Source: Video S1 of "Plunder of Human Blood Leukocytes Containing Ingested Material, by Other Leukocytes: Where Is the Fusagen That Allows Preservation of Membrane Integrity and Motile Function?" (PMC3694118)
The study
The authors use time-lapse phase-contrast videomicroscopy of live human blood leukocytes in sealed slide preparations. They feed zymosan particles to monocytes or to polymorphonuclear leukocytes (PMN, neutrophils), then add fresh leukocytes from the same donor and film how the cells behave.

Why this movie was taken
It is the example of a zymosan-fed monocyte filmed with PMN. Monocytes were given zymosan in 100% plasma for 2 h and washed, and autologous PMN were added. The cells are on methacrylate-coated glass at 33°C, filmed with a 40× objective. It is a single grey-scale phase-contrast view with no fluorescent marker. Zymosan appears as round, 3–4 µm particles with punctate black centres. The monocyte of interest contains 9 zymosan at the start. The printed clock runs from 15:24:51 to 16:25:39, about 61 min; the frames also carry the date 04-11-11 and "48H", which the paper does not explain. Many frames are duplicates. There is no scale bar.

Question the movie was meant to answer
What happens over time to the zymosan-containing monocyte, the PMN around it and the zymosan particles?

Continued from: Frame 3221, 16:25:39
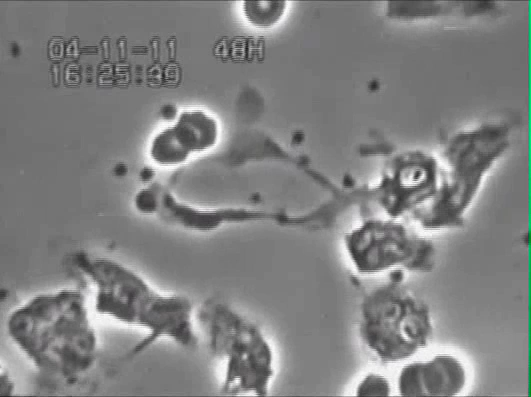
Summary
Monocytes and neutrophils share receptors for opsonised zymosan, and complement is known to be critical for neutrophil chemotaxis and adhesion to it (PMC3551912). At 15:24:51 an intact monocyte held all its cargo, with no neutrophil touching it. Early visits (by 15:30:58) became firm adhesion, with four attached by 15:40:17 and seven by 15:52:05. The first neutrophil took one particle early. Meanwhile the monocyte's border blebbed, suggesting lost cortical support. Between about 15:44 and 15:48 the fourth neutrophil enclosed four particles, and the blebbing part collapsed into a dark, knobbed fragment. From 15:52:46 the neutrophils separated, at least five of them with ringed particles, leaving that fragment, pale residue and taut strands. Neutrophils returned in waves to the carriers. The fourth neutrophil ruffled, showed at least five particles at 16:18:51, and left its tether by 16:22:35. The first carrier stopped moving after 16:16:48. No molecular signal was visible, so chemotaxis and its mediators are inferred.

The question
Largely answered. Neutrophils gather on the zymosan-laden monocyte, deform it, and take its zymosan into their own cytoplasm. The intact cell (15:24:51), the crowded, blebbing cluster (15:42:19), four particles inside the fourth neutrophil (15:48:54) and the separate carriers (15:55:42) show this best. The ringed bodies in five neutrophils come to about the nine the authors counted, so little if any cargo seems left in the monocyte, although overlap makes some counts uncertain. The monocyte itself does not reappear as a whole cell; it was most likely torn apart and killed, leaving strands and fragments, but no viability marker proves death. The mobile cell with the largest share could be mistaken for a recovered monocyte, yet its particles can be followed into the fourth neutrophil. A single movie without a zymosan-free monocyte cannot show that the zymosan caused the attack.

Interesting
First, one late arrival took about half the cargo. It wedged in beside the blebbing part, so access to a failing cortex, rather than early attachment, may decide who gets the particles. Confidence is moderate; labelling neutrophils by order of arrival, with a membrane-integrity dye in the monocyte, would test it.

Second, theft need not look like this. In the study's companion movie of a monocyte that survives, neutrophils take several particles while the sampled frames show no persistent blebbing. Blebbing may mark the point where removal of particles becomes dismemberment; trogocytosis by neutrophils is known to kill antibody-coated tumour cells (PMC10742634). Confidence is moderate; calcium imaging, and blocking CD11b/CD18 or the oxidative burst, would separate tearing from chemical injury.

Third, carriers fared differently. The fourth neutrophil moved off with at least four particles, while the first, with one, froze from 16:16:48 to the end, just after other neutrophils had crowded it. Attack by neighbours, rather than the particle load, may have disabled it. The arrest is clear but its cause is not; anchorage is also possible. Death dyes, and single carriers with and without fresh neutrophils, would help.

